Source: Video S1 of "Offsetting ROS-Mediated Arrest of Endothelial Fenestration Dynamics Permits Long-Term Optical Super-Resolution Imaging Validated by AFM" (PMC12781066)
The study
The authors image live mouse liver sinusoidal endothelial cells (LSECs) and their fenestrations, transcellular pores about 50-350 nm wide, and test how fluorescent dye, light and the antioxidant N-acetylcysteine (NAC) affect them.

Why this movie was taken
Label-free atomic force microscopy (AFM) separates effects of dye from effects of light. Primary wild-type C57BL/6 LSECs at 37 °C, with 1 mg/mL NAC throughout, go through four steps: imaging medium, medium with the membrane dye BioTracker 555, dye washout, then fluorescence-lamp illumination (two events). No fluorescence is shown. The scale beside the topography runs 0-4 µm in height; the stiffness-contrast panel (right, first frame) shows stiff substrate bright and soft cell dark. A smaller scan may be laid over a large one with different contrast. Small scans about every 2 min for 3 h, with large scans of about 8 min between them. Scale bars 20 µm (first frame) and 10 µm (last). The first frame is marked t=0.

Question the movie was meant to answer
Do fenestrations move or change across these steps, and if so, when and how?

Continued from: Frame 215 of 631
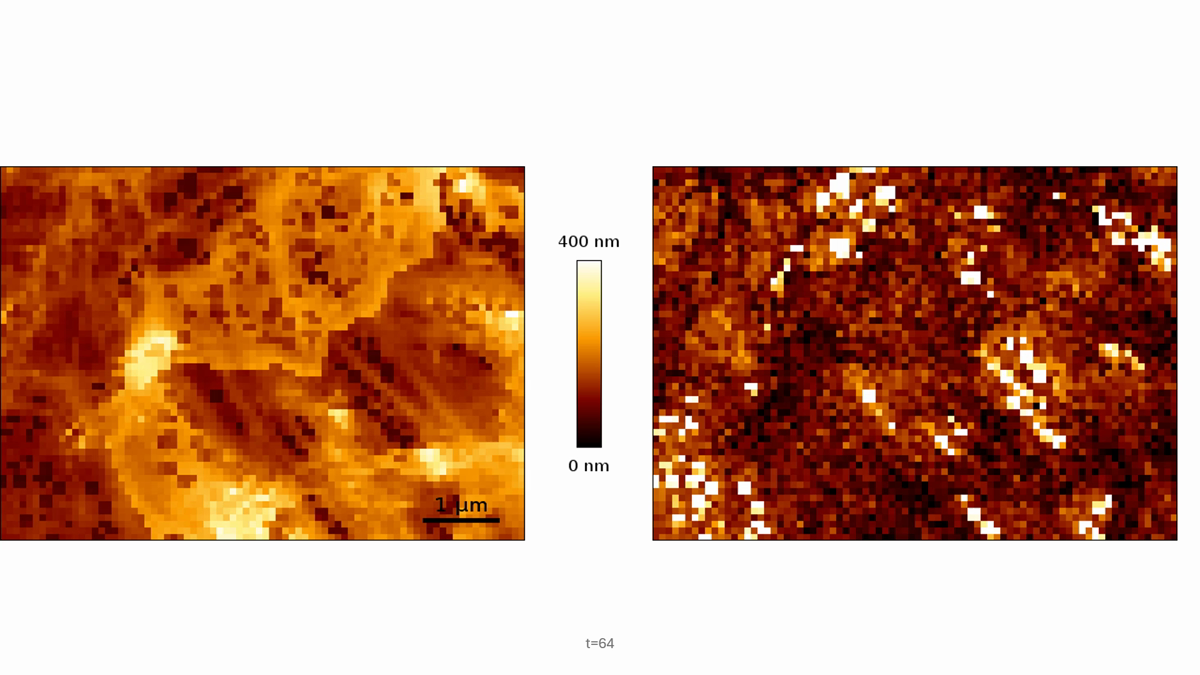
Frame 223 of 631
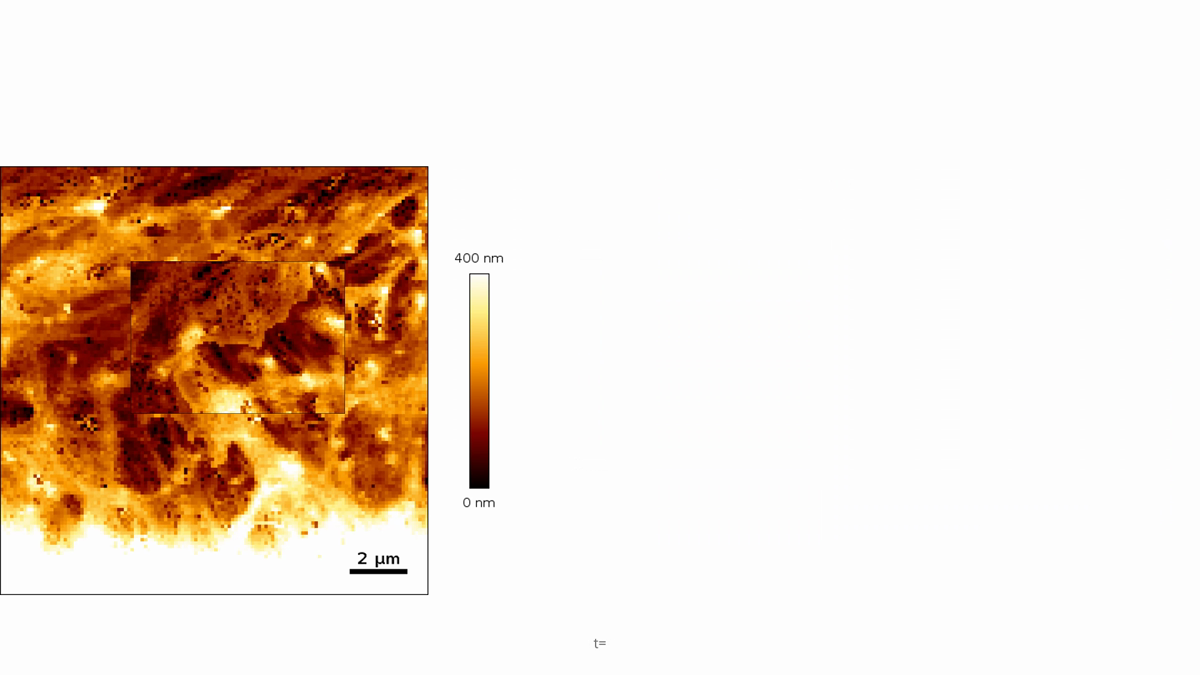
The remodelled region lies in a broader belt of sieve plates, and this view adds context but shows no new change. The inset repeats the t=64 pattern, with the same sharp cytoplasmic edge and ridged plates. Around it, low, pitted fields 1-3 µm across, probably sieve plates, are separated by raised cytoplasm. Toward the nucleus the cell rises past the 400 nm limit of the display, so whether plates continue there cannot be read from height. On the side away from the nucleus, long, roughly parallel ridges with pits between them could be actin bundles channelling the pores into rows.

One low field at the inset's corner continues into a plate outside it, so the scans partly join. The sharp edge, however, cannot be followed clearly beyond the inset, so the surroundings do not help tell an overlapping cell layer from a local fold or thickening. Dye is still in the medium, and the cell keeps many pitted fields, but without a time or stiffness map this scan cannot show whether their pores are open.

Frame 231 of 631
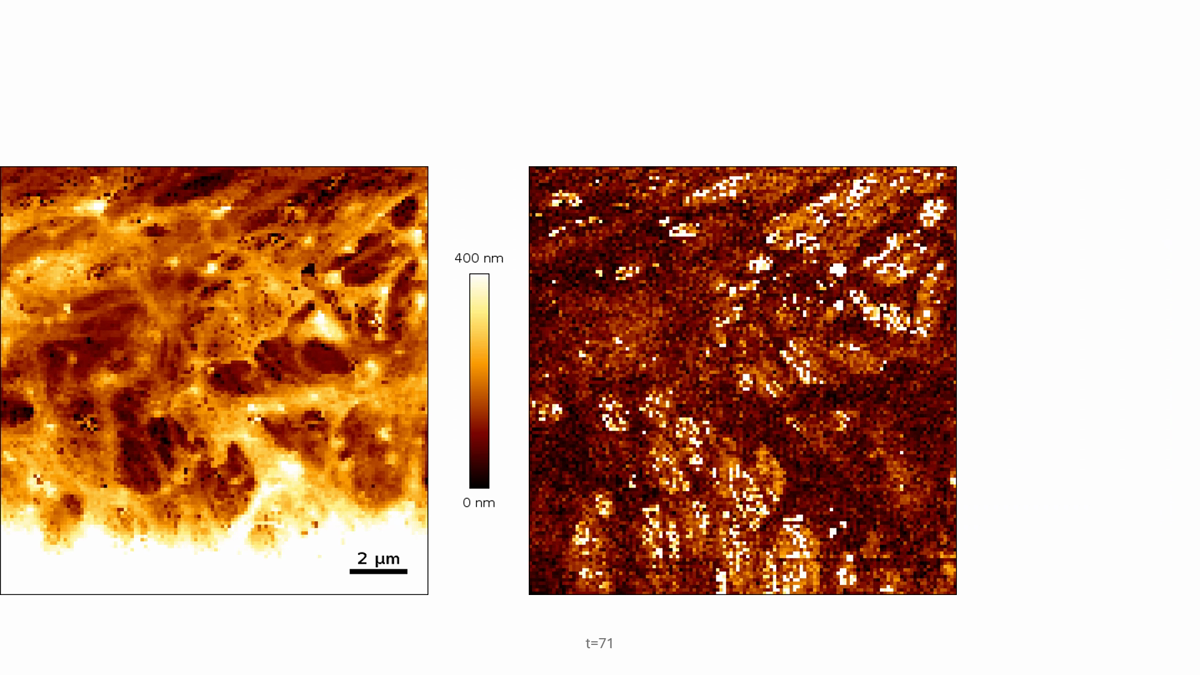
The cell holds open pores across much of the surveyed area at t=71, after roughly half an hour in dye, but not in every thin patch. Many low fields coincide with clusters of stiff points, and along the parallel ridges away from the nucleus these points form short rows, supporting actin-bounded pore rows. Other low regions stay soft or only moderately stiff, so thin cytoplasm there is probably unperforated, or its pores are too narrow for the tip.

With the inset gone, the ridged plates seen at t=64 persist as oval fields between raised strands, and one now has few stiff points. The sharp cytoplasmic edge is less distinct, perhaps remodelled further, though this coarser scan could blur it. In the pitted cytoplasm beside it, one deep, stiff opening about 0.5 µm wide is probably a gap or fused pores.

Stiff clusters continue toward the nucleus where the displayed height exceeds 400 nm, so sieve plates extend there too. The dye has plainly not abolished fenestrations, although this single survey cannot show a partial loss or gain.

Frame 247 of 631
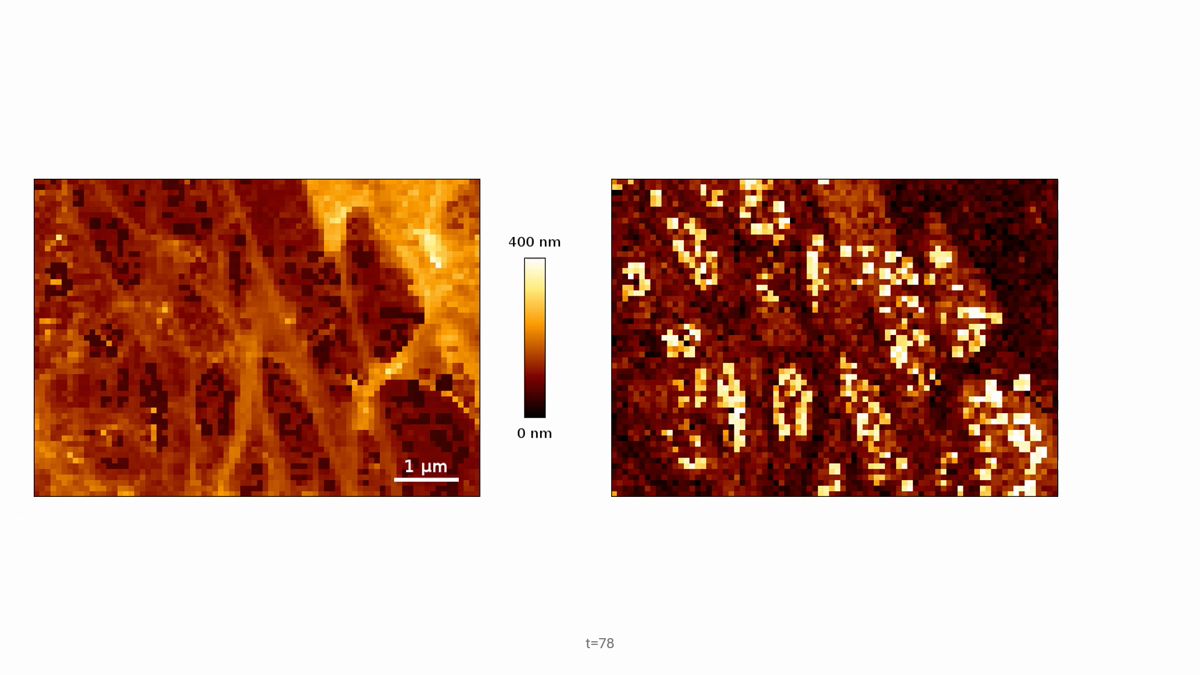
The cell still keeps open fenestrations at t=78, in the first fine scan after the dye was rinsed out, grouped into many small sieve plates. Within a net of thin branching strands, probably actin-rich, stiff points match pits in separate oval or elongated groups about 0.5-1.3 µm long. In several plates the stiff points ring a softer centre, so the pores probably line the rim next to the strands, around intact cytoplasm or pores too narrow for the tip. Tip contact with steep pore edges could also exaggerate the rings.

Thicker, soft, pore-free cytoplasm borders this region with a sharp edge and sends a narrow arm between two densely perforated fields, perhaps a lamella folding over or growing across the plates. If it is the edge seen at t=64, it persisted, and its faintness at t=71 was more likely blur than loss.

I cannot match these small plates confidently to those at t=71, so the scan may have moved and the difference need not be remodelling. For the same reason, the richer pore pattern here cannot be read as recovery after washout.

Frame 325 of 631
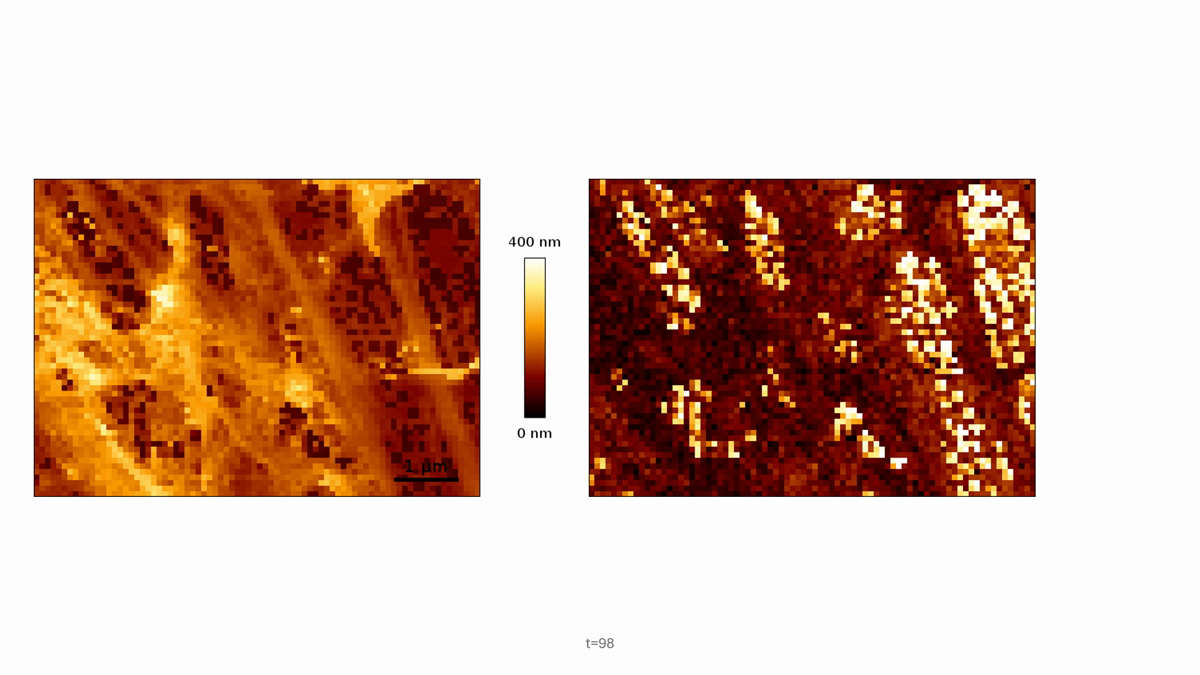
The cell is now regrouping its pores: plates beside the thick cytoplasm gain open pores while those farther away lose them. Next to the sharp edge, one plate widens and its few stiff points multiply along most of its length between t=78 and t=82. One end stays only moderately stiff, probably thin, unperforated cytoplasm. The edge is pushed back rather than advancing, which weakens my idea of a lamella growing over the plates, and the narrow arm persists as a thin ridge.

Away from the edge, two small oval plates give way to one field bounded by curved strands at t=85, and by t=88 the stiff points in this area have roughly halved. The first lamp illumination comes between t=93 and t=96. Pores there are still open at t=96, but by t=98 much of the cytoplasm is higher and soft, with stiff points left mainly in short lines and arcs, so many have probably closed or narrowed. The neighbouring long plate keeps a dense lattice of open pores.

Both the gain and the loss were under way in washout medium before the lamp was used, so light is not needed to start them. Actin-supported strands may drive this, locally rather than cell-wide. The view shifted by about 0.8 µm between t=93 and t=96, so whether light hastened the loss cannot be told.

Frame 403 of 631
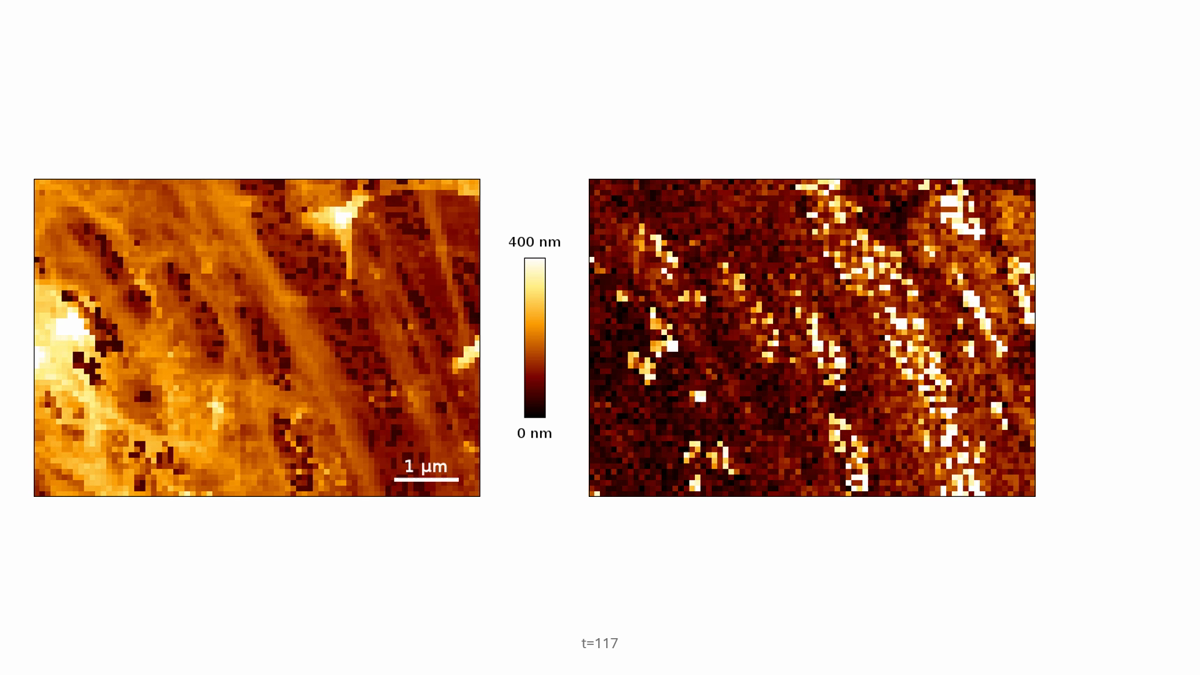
The cell reorganises its pores from broad plates into narrow parallel rows, without losing them altogether, in the interval between the first and second illuminations. By t=110, two plates on the same side of the main strand have joined into a continuous belt several micrometres long, and the strand has become a straighter ridge. Actin bundles aligning under tension could do this, though actin is not imaged. The broad outer plate changes too: ridges divide it by t=114, and at t=117 its stiff points lie mainly in short rows, so pores between them have probably closed or narrowed below the tip's resolution.

Across the strand, where much of the cytoplasm was raised and soft at t=98, lines of stiff points appear by t=108 and lie in elongated pitted plates by t=114-117. Pores have probably opened or reopened there, so the earlier loss was not a one-way collapse. Farther out, cytoplasm thickens to about 400 nm or more beside a few remaining openings.

The scans skip from t=102 to t=108, so individual pores cannot be followed across that step. The reorganisation follows light in time, but the cell was also remodelling in control and washout medium, so light cannot be named as its cause.

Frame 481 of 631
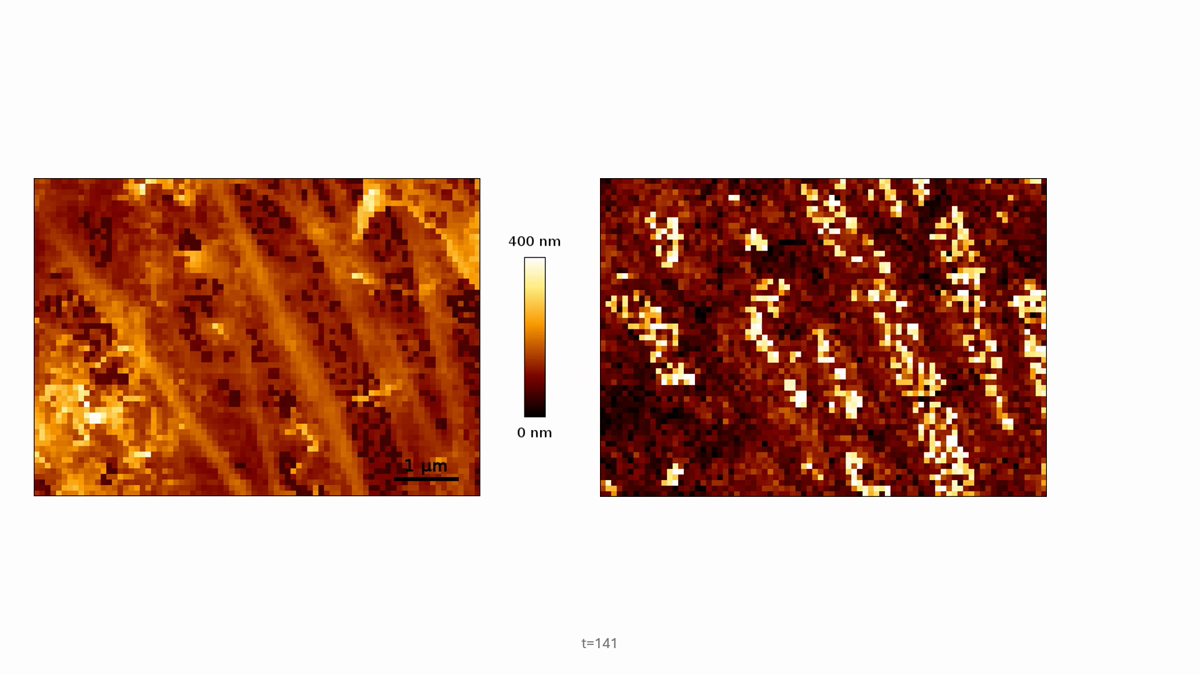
The cell now holds its row pattern while individual pores keep rearranging within it, which suggests a longer-lived scaffold around more labile openings. A second illumination falls between t=117 and t=123, yet from t=117 to t=141 the main belt of stiff pits stays beside the same straight ridge, and the short plates reopened across it persist with changing outlines. A second long ridge becomes clearer by t=124-127 and remains, consistent with actin bundles aligning, though actin is not imaged.

The plate beside the thicker, soft cytoplasm changes most. Its stiff points merge into compact patches from t=126, and by t=138 two deep openings, each about 0.5 µm wide, dominate it. By t=139 a row of smaller pores occupies that place, and it remains at t=141. Pores probably fused, then the cytoplasm between them re-formed within a minute or two, so such gaps need not be permanent damage; a briefly unresolved lattice could look similar. The adjacent thick cytoplasm thins by t=127 and rises again by t=130-132, although height levelling may contribute.

Open pores remain throughout, with no collapse in the 20 minutes after the second illumination.

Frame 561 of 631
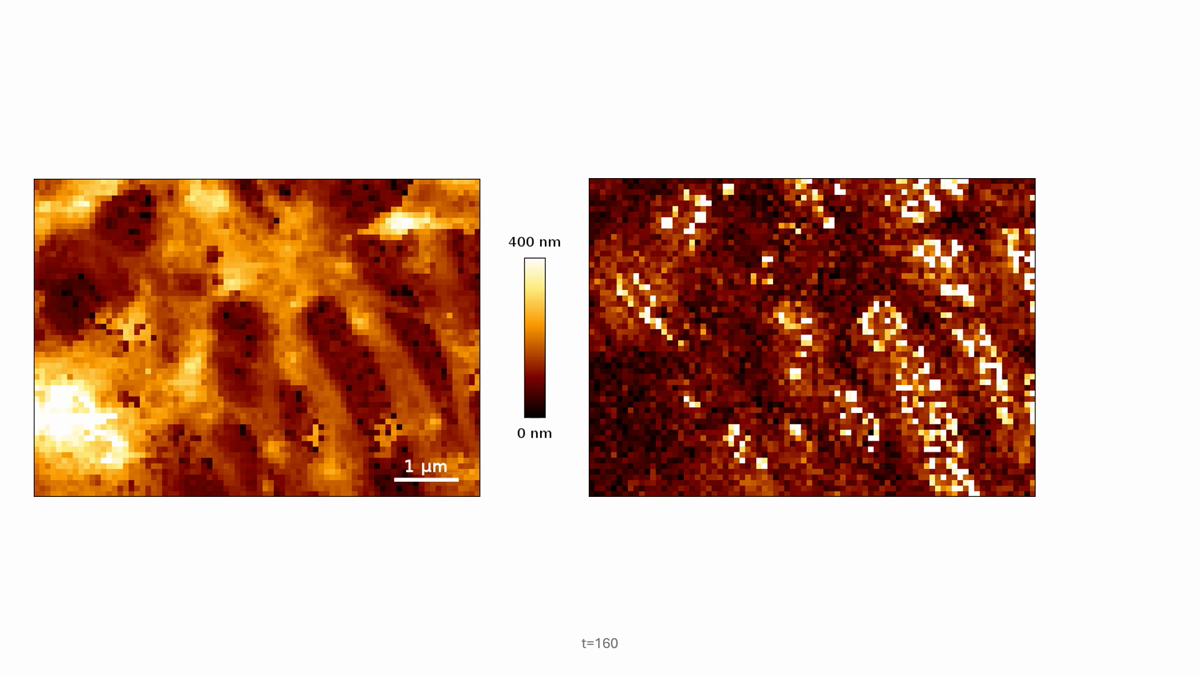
The cell is now remodelling the scaffold as well as the pores, in an interval that contains two more illuminations. The third falls between t=141 and t=144. The straight ridge beside the main belt is broken and lumpy by t=144, but the belt of stiff pits stays long until t=148. The fourth falls between t=148 and t=154. By t=154 the belt has thinned along its upper half, and by t=157-160 it ends in a rounded cap roughly 2 µm short of its former extent. Raised, soft cytoplasm crosses the vacated stretch, so most pores there have probably closed or narrowed below the tip's resolution as the thin layer thickened. The ridge becomes an irregular branched network, so my longer-lived scaffold holds for tens of minutes, not indefinitely. Actin bundles may be releasing tension or rejoining, though actin is not imaged.

Loss is uneven. The row beside the thick cytoplasm shrinks to a thin line after t=145, a deep opening about 0.3 µm wide appears nearby only at t=156, and a low central plate has few stiff points, so thin cytoplasm alone does not guarantee open pores. The rest of the belt and its outer neighbour stay perforated. The height rise after t=141 may partly be levelling, but the stiffness loss comes later.

The belt's retreat follows the fourth illumination in time, but its start is hidden in a six-minute gap, and comparable changes crossed such gaps without light, so this is a coincidence to test rather than a proven light effect.

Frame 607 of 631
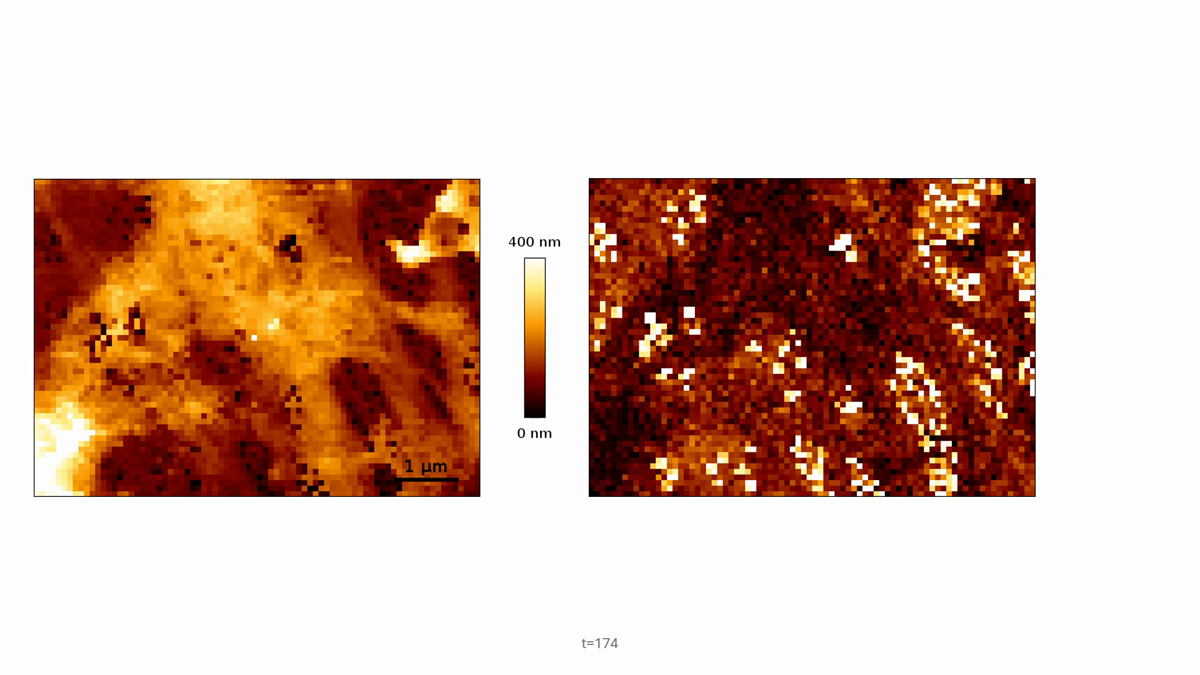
The cell keeps remodelling within minutes after the fourth illumination, opening and closing small sites even as raised, soft cytoplasm spreads across the middle of the scan. The low central plate shrinks to a shallow pit by t=168, then widens again to about 0.8 µm with many stiff points by t=171, and is shallow with few stiff points at t=172. Its pores probably reopened, then closed or narrowed below the tip's resolution. A separate deep, stiff opening about 0.4 µm wide appears nearby in thick cytoplasm at t=168, weakens from t=169 and is gone by t=174, so it probably resealed. By then another small site, about 1 µm away in the same thick cytoplasm, has deepened into a stiff opening of similar kind.

Beside the thick, soft mound, a low field broadens and gains stiff points, so loss is not uniform. The main belt remains, now a shorter plate with pores mostly along its rim, though the view drifted by about 0.5 µm, which accounts for part of its apparent retreat. The scans skip from t=162 to t=168. All this follows illumination, but openings of this size also came and went in control medium, so their turnover is not evidence of light damage.

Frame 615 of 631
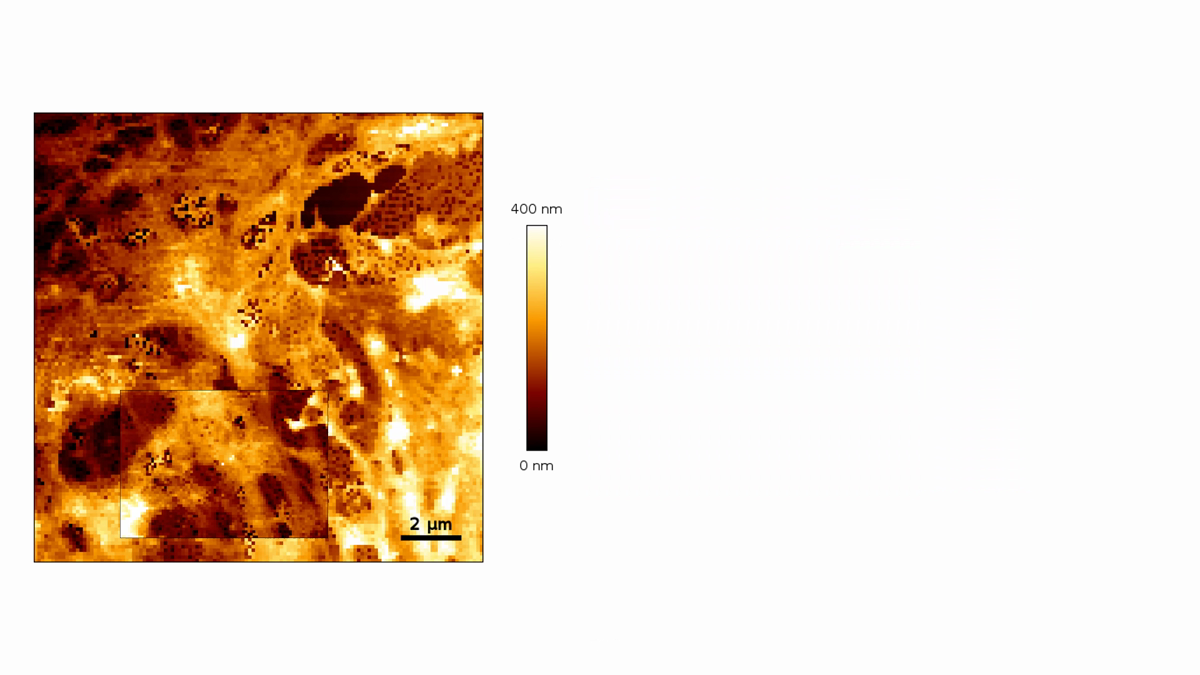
The cell still has pitted, thin cytoplasm well beyond the tracked patch after four illuminations, so the thickening at its centre is not cell-wide loss of fenestrations. The inset repeats t=174, and around it this 15 µm scan shows clusters of small pits, some isolated within raised cytoplasm. One field about 3 µm across is densely and evenly pitted, as expected of a well-preserved sieve plate.

Right beside that plate lies a deep, smooth-floored opening about 2 µm wide with a smaller one next to it, both far too large for fenestrations. They are probably gaps, where pores fused or the cytoplasm tore or retracted, though very thin unperforated cytoplasm could look similar. Raised cytoplasm continues out of the inset, so the thickening there belongs to a wider ridge system.

With no stiffness map or time, I cannot say whether pits or openings reach the substrate, when the large ones formed, or whether light contributed. A stiff opening more than 1 µm wide was already present in control medium at t=13, so a large opening alone does not point to light.

